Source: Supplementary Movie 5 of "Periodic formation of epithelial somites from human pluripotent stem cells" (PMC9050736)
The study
The authors make "somitoids", organoids from human induced pluripotent stem cells (iPSCs) meant to model how somites, the embryonic cell blocks that prefigure the vertebral column, form from presomitic mesoderm. About 350 iPSCs are aggregated per well, treated for 2 days with a WNT activator, bFGF, and TGFβ and BMP inhibitors, then moved to plain medium. Matrigel, an extracellular matrix mixture, is normally added on day 4 at 10%.

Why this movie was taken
It is part of the tests of culture conditions, here Matrigel concentration. Four panels side by side, labelled left to right: W/O (without) Matrigel, 5%, 25% and 50%; the standard 10% is not shown. Filming starts on day 6. Images are bright field, with no fluorescent marker, from an Opera Phenix system (wide-field, 10x air objective), one frame every 10 min. The printed clock (hours:minutes) runs from 00:00 to 24:40. No scale bar; the ends of the somitoids are not labelled.

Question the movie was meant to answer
Does the Matrigel concentration affect the shape of somitoids and the structures they form over time, and if so how?

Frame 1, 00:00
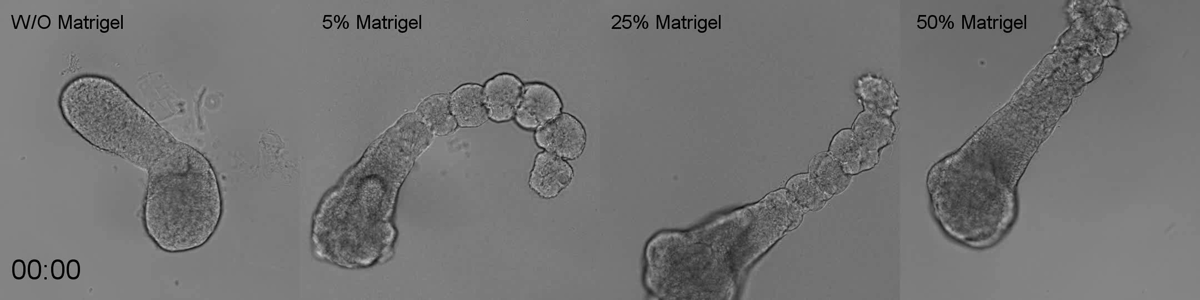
Each somitoid is a lab-grown stretch of human presomitic mesoderm, the tissue that the embryo cuts into somites. In embryos, a segmentation clock of oscillating genes sets the rhythm. As cells leave the posterior WNT/FGF signals, groups of them become epithelial around a core or small cavity and separate from their neighbours. Matrigel supplies laminin and other basement-membrane ligands, which probably help the outer cells polarize through integrins and hold a boundary. The comparison asks how much of this external matrix segmentation and shape need.

By day 6, the Matrigel-treated tissues have already segmented. At 5%, a curved single-file chain of about seven rounded, somite-like blocks joins an unsegmented stem and a dense bulb. At 25% the chain ends in a ragged cell cluster, and its older blocks already look two-lobed, which may mean paired somites. The smaller, less distinct blocks beside the stem are probably the youngest, which would make the bulb the posterior end; the study's companion reporter movie also shows HES7, a clock gene, in the bulb and adjoining stem rather than in the blocks. At 50%, a long stem remains unsegmented, with crowded, irregular lumps at its far end, partly out of view.

Without Matrigel, the tissue has elongated into a smooth lobe attached to a rounded bulb, but no somite boundaries are visible. The crease where they meet could be a fold: a similar crease marks the junction of stem and bulb at 5%. So axis extension can occur without added matrix, while block formation appears to depend on it. Bright field cannot show cell identity or clock activity, and each condition is represented by one somitoid.

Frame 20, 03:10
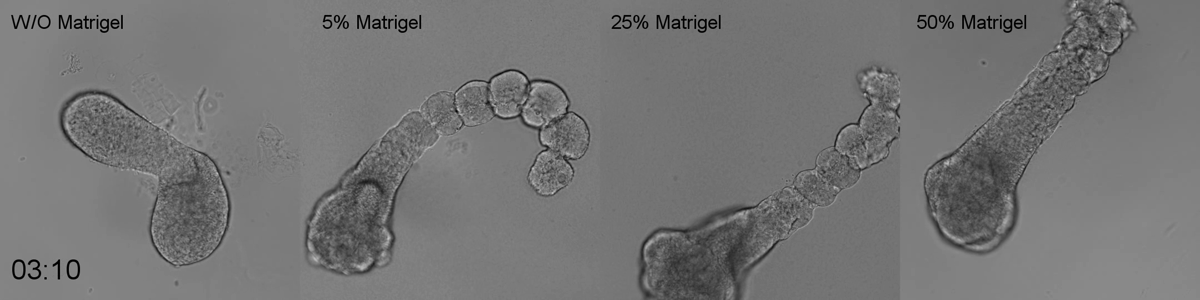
In the Matrigel-treated tissues, segmentation seems to be advancing into the stem, supporting the idea that the bulb is posterior and the youngest blocks lie beside the stem. At 5%, the stem tissue next to the chain bulges and begins to pinch into a block, while the older somite-like blocks keep their rounded form. At 25%, the last blocks before the stem have rounder outlines and clearer clefts. The human segmentation clock runs at about five hours per cycle in other work, so roughly one new block or less in three hours is plausible.

At 50%, the distal stem becomes coarser and lumpier without a row of single blocks. Cells there are probably clustering and epithelializing, but boundaries are not spanning the tissue's width.

Without Matrigel, the bulb gradually lengthens and its tip narrows, yet no somite boundary appears. The crease persists without pinching the tissue apart, consistent with a fold. Growth or cell rearrangement could drive this lengthening.

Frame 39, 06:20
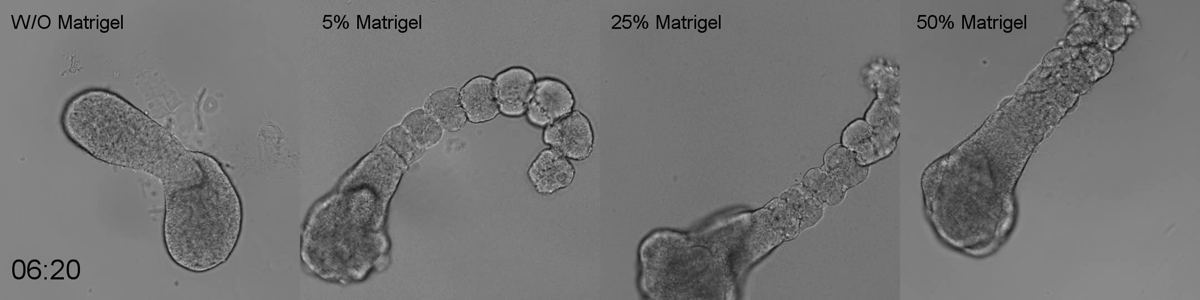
The presomitic mesoderm is being converted into somite-like blocks faster than the tissue replaces it, most clearly at 5% Matrigel. The bulge beside the chain rounds into a separate block, then a smaller one emerges behind it, bounded by a new cleft at the stem. The unsegmented stem shortens as boundaries advance toward the bulb. Two steps in about three hours need not contradict a five-hour clock, since visible clefts lag behind the molecular prepattern.

At 25%, the stem tissue beside the chain also resolves into rounded lumps, though their clefts are less distinct. At 50%, the coarse zone spreads toward the bulb as several small clusters across the tissue's width. Epithelialization is probably progressing there without being coordinated into single blocks; why is unclear from one somitoid.

Without Matrigel, the bulb lengthens slightly but no boundary forms, and the crease does not deepen into a separating cleft. Its tip is now broadly rounded, so the earlier narrowing was transient.

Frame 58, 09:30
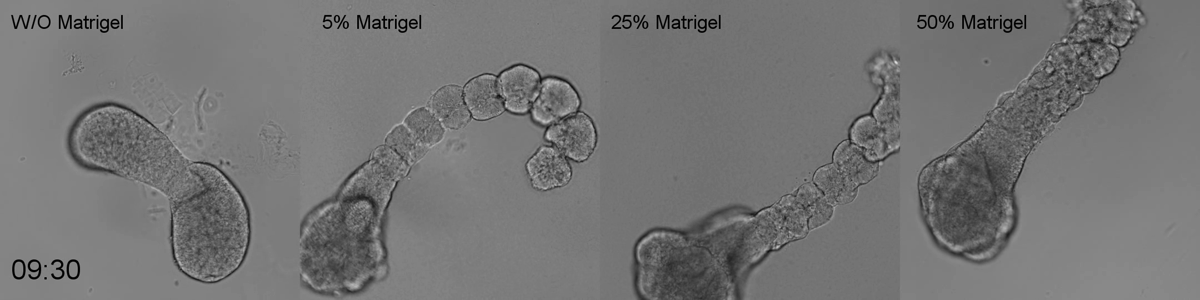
At 5% Matrigel, segmentation takes another step toward the bulb: a small block becomes distinguishable at the stem's distal end as a faint cleft forms behind it, leaving only a short unsegmented stretch. The boundary cells are probably becoming epithelial and losing adhesion to their neighbours. The older blocks stay separate and rounded, so their boundaries hold while new ones form.

At 25%, lumpy tissue now reaches almost to the bulb, and notches sharpen along both of its edges. Several levels of the chain now resolve into two lobes lying side by side. That is the layout of paired somites, one of the three somitoid types shown in the study's companion movie, so a two-abreast chain need not mean faulty segmentation. At 50%, the coarse zone also advances and shortens the smooth stem, still as several clusters side by side without clear levels. The matrix-rich tissue therefore keeps maturing, but its cells do not gather into orderly somite-sized units; whether the matrix causes this cannot be told from one somitoid.

Without Matrigel, the bulb lengthens slightly and the other lobe bends and becomes blunter. The crease persists with no new boundary, so changes in overall shape continue without visible segmentation.

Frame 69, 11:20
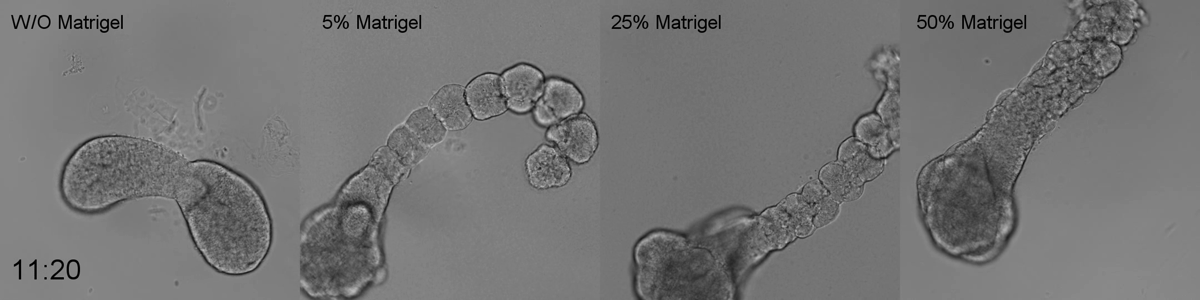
Without Matrigel, the somitoid is still changing shape without segmenting. Its two lobes swing the same way, so part of the motion is the whole tissue rotating, probably because little matrix anchors it. The lobe opposite the bulb also truly bends, with one flank becoming concave and the other more arched. Unequal growth or cell rearrangement between the flanks could do this, as could uneven surface tension. The junction crease softens rather than deepening, which favours a fold or overlap over a forming somite boundary.

The Matrigel-treated tissues barely move while segmentation goes on. At 5%, the newest small block, the ninth, gains a notch on both flanks and a clearer cleft behind it. The cleft behind the eighth block appeared near 05:30, so this step comes about five to six hours later, close to the human clock period of roughly five hours (PMC12404203). At 25%, lumps near the bulb become rounder with sharper clefts and lie two abreast, as paired somites would, so earlier boundaries are maturing. At 50%, the clustered zone coarsens and edges slightly toward the bulb, still without single blocks.

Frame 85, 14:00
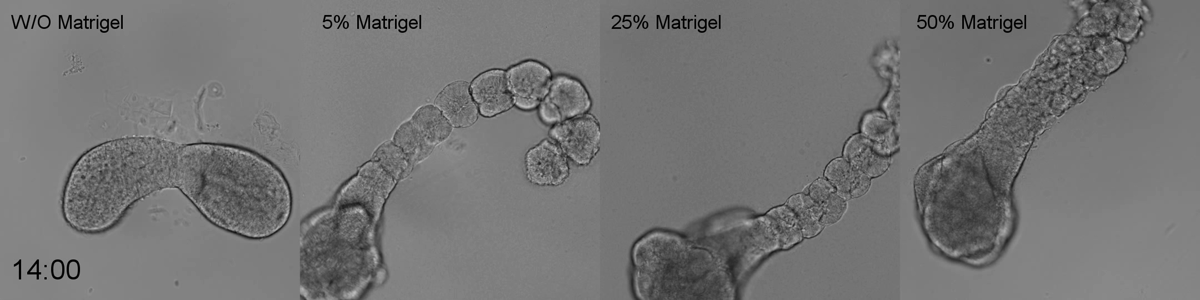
The 25% tissue is now refining its segments more than adding new ones: crowded lumps near the bulb become rounder, and successive levels of the chain resolve into two rows of rounded units, often unequal in size. Cells are probably tightening their epithelial contacts and sorting along shared boundaries. Human somitoids made with a related protocol often form paired somites: 88% of wild-type ones did so in one study (PMC12404203). These two rows are therefore probably pairs rather than disorder, although bright field cannot prove it.

At 5%, segmentation continues in single file. The ninth block's rear cleft now crosses the tissue, and the short remaining stem begins to pinch beside it, while older blocks stay rounded. At 50%, the clustered zone still spans the tissue's width without resolving into single blocks or clean pairs, so its irregular layout persists.

Without Matrigel, most of the motion is rotation, as both lobes swing the same way. The curved lobe's inner flank also becomes more concave. The junction looks more necked, but turning exposes it differently and the crease inside the bulb persists, so this is not clear segmentation. A faint lengthwise band appears in the bulb, possibly a groove or an effect of rolling.

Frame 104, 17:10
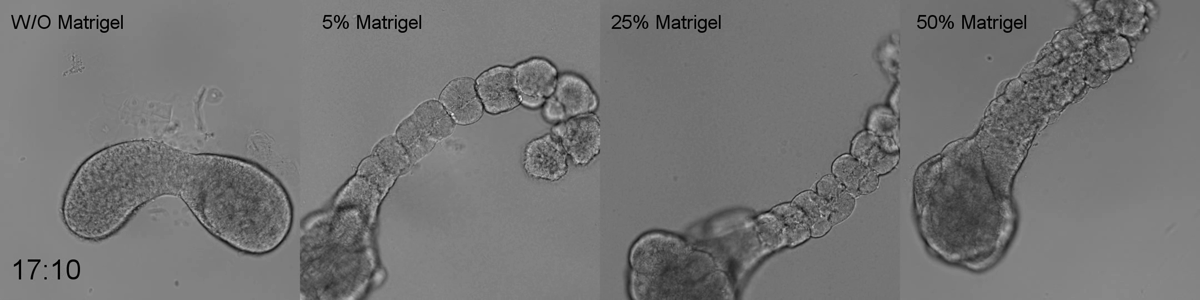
Segmentation is nearing the end of the available stem in the Matrigel-treated tissues. At 5%, a tenth block pinches off beside the bulb: a cleft enters from one flank by about 15:00 and then deepens, leaving little unsegmented tissue. Boundaries are not all stable, however. The cleft between the seventh and eighth blocks fades after about 15:00, until the two look like one elongated unit with only a shallow waist. They may be partly fusing, or their shared boundary may be tilting out of focus; the clefts on either side of them stay sharp. At 25%, the two rows of units keep rounding up and a further lump separates near the bulb.

At 50%, the clustered zone creeps farther down the stem and its edge lumps become more distinct, still without single blocks spanning the axis. Tissue maturation therefore continues while its organization remains irregular.

Without Matrigel, the somitoid bends further, deepening the concavity between its lobes as the bulb swings. The crease shifts toward that inner flank and blurs, and the lengthwise band fades. This favours a shallow fold reshaped by bending or rolling over a stable somite boundary.

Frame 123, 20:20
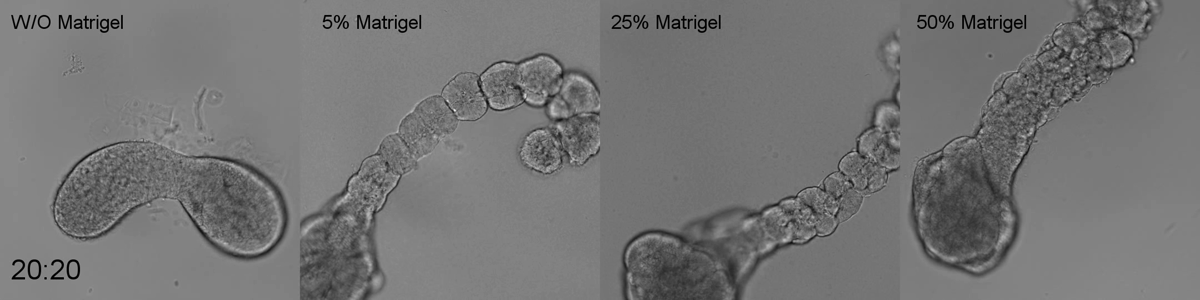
In the three Matrigel-treated tissues, the last presomitic tissue is still being converted, but it is organized differently in each. At 5%, the remaining stem beside the bulb becomes lumpy and its base pinches in, so the youngest tissue is probably epithelializing. These last units look less clean than the older blocks. The seventh and eighth blocks still read as one elongated unit across a faint cleft, while the clefts on either side of them remain sharp. At 25%, new lumps form up to the bulb's neck and the two rows persist, consistent with paired units that are not always level with each other. At 50%, rounded clusters become distinct along both flanks of the coarse stem and reach closer to the bulb, again without spanning the axis. Cells there evidently can form local units; what fails is probably their coordination across the tissue's width.

Without Matrigel, the somitoid shifts slightly toward the curved lobe's free end while the bulb swings a little, and the depth of the bend hardly changes. The tissue stays continuous across the waist, with no new boundary, so this is mostly movement of an unsegmented tissue, perhaps with slow growth.

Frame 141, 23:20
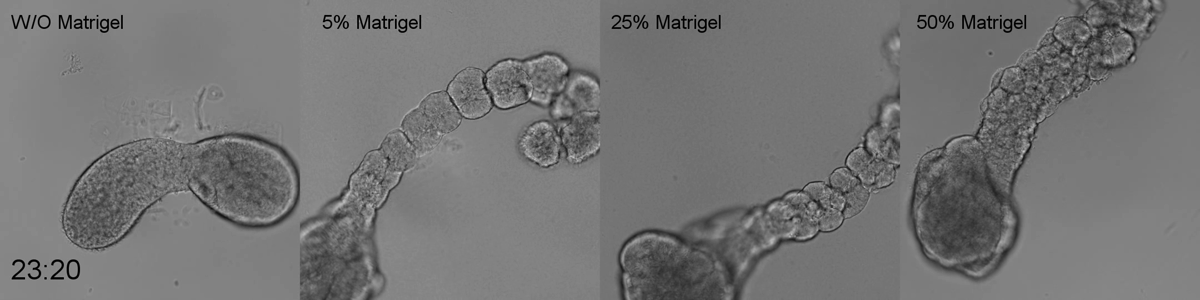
Segmentation has slowed in the Matrigel-treated tissues, probably because little competent presomitic mesoderm remains outside the bulbs. At 5%, the small units beside the bulb remain less clean than the older blocks, but their notches persist and no clear new block separates. The seventh and eighth blocks have not regained a sharp cleft. At 25%, the two rows of rounded units hold their arrangement, while the newest stretch beside the bulb is too far out of focus to count blocks. At 50%, the last smooth stem keeps turning coarse and gains lumps along its flanks, so conversion continues there, leaving only a short finer-textured stretch beside the bulb. The bulb itself also keeps enlarging, so the tissue has not simply stopped growing. Patterning differences therefore persist as the tissues mature.

Without Matrigel, the bulb swings outward, mostly in the first hour, then only wavers. The curved lobe turns the same way but its tip travels less, so the tissue mainly rotates as a whole while unbending slightly at the waist. The crease on the inner flank becomes distinct again, so its earlier blurring was probably an effect of orientation. It stays local while tissue remains continuous across the waist, which still favours a fold over a somite boundary.

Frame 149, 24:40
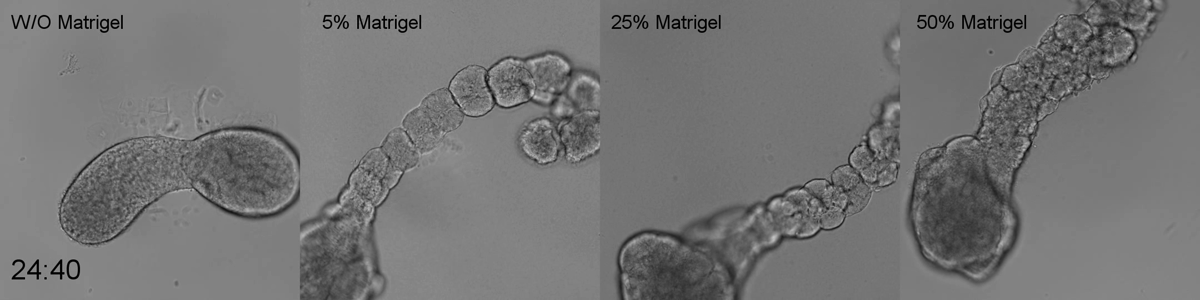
Patterning has nearly reached its end state: over these 80 minutes, no Matrigel-treated somitoid clearly adds a new block. At 5%, the single-file chain and its less clean youngest units keep their arrangement, with the seventh and eighth blocks still read as one elongated unit. At 25%, the two rows of units persist, and at 50%, clusters still crowd side by side down to a short finer-textured stretch next to the bulb. The differences between these tissues therefore outlast active segmentation. Most epithelial boundaries, once formed, are probably hard to undo, but the faded cleft at 5% suggests that some can weaken.

Without Matrigel, the somitoid straightens slightly: the bulb and the free end of the curved lobe both drift away from the concave flank, so this is unbending more than rotation. The crease stays local and the waist continuous.

Across the movie, elongation does not require added matrix, but visible block formation appears to. The 5% tissue forms a single row, the 25% tissue what look like pairs and the 50% tissue irregular clusters. Single and paired chains are both shown as somitoid types in the study's companion movie, so the difference between 5% and 25% may be ordinary variation rather than an effect of dose. With one somitoid per dose, only the contrast with no Matrigel is strong.

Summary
Presomitic mesoderm is turned into somites when clock-timed groups of cells become epithelial and separate, normally from the anterior end backward. The Matrigel-treated somitoids behave this way: boundaries advance along an unsegmented stem toward a bulb that is probably posterior, since the study's companion movie shows the clock gene HES7 in the bulb and adjoining stem. Matrigel probably helps by giving outer cells basement-membrane ligands for polarizing.

At 00:00 the 5% tissue already has about seven blocks, the last still joined to the stem. New clefts appear behind the eighth block near 05:30, the ninth around 11:00 to 12:30 and the tenth from about 15:00, roughly in keeping with a five-hour human clock (PMC12404203), and the stem is nearly used up by 20:20. From about 15:00 the cleft between the seventh and eighth blocks fades. At 25%, lumps reach almost to the bulb by 09:30 and resolve into two rows by 14:00. At 50%, a coarse zone of clusters spreads down the stem; rounded units line both flanks by 20:20, and the last smooth stem is still turning coarse at 23:20.

Without Matrigel, the elongated tissue bends, turns and changes proportions without forming somite-like blocks. Its persistent crease looks more like a fold than a boundary, and a similar crease marks the junction of stem and bulb at 5%.

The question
Yes, shape and structure differ between the panels. Without Matrigel, the somitoid elongates but shows no blocks from 00:00 to 24:40. At 5%, a single-file chain forms. At 25%, clear blocks lie two abreast (14:00 to 24:40). At 50%, many clusters crowd side by side across a broader stem (14:00 to 24:40). Added matrix therefore seems necessary for visible segmentation in this protocol. Somite identity may not need it: in a related somitoid protocol the somite marker MEOX1 appears with or without Matrigel (PMC13555414), and another human protocol forms somite-like rosettes in suspension without matrix embedding (PMC8906808).

The movie answers this partly. The contrast with no Matrigel is clear, but a ranking of doses is not. Single and paired chains are both somitoid types in the study's companion movie, so 5% and 25% may differ by ordinary variation. Only the irregular 50% tissue hints at a harmful excess, and each dose rests on one somitoid. The 10% standard and the first blocks are not shown, and bright field cannot reveal molecular segmentation.

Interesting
First, stem tissue changes progressively toward the bulb at every Matrigel dose, even where blocks are irregular. Maturation timing may be separable from block arrangement. Confidence is moderate. In a related protocol, HES7 already oscillates in somitoids before Matrigel is added (PMC12404203). Live HES7 and MESP2 reporters across doses, including no Matrigel, would show whether the clock and prepattern persist when boundaries fail.

Second, the number of units across the axis differs: one at 5%, two at 25%, several at 50%. The rows at 25% are probably paired somites (moderate confidence). The clusters at 50% could be several epithelial centres in a wide tissue, since mouse trunk-like structures can form grape-like somite clusters under altered signalling (PMC8906808), or poorly aligned pairs (low confidence). Scoring single, paired and clustered types in many somitoids per dose against stem width would test whether matrix or tissue width sets the number. N-cadherin, laminin and apical-marker imaging in 3D could resolve the units, and inert gels of matched stiffness with varied laminin would separate mechanics from ligand signalling.

Third, the youngest 5% blocks are smaller and less clean than older ones, and two mid-chain blocks come to look like one. Shrinking presomitic mesoderm could produce smaller segments, or young blocks may still be growing. The faded cleft could be partial fusion from weak anterior-posterior identity at that boundary, or a tilt out of focus, although its neighbouring clefts stay sharp. Confidence is moderate for size, low to moderate for fusion. Tracking block volumes with a membrane reporter, with UNCX and TBX18 staining across the faded cleft, would distinguish these.

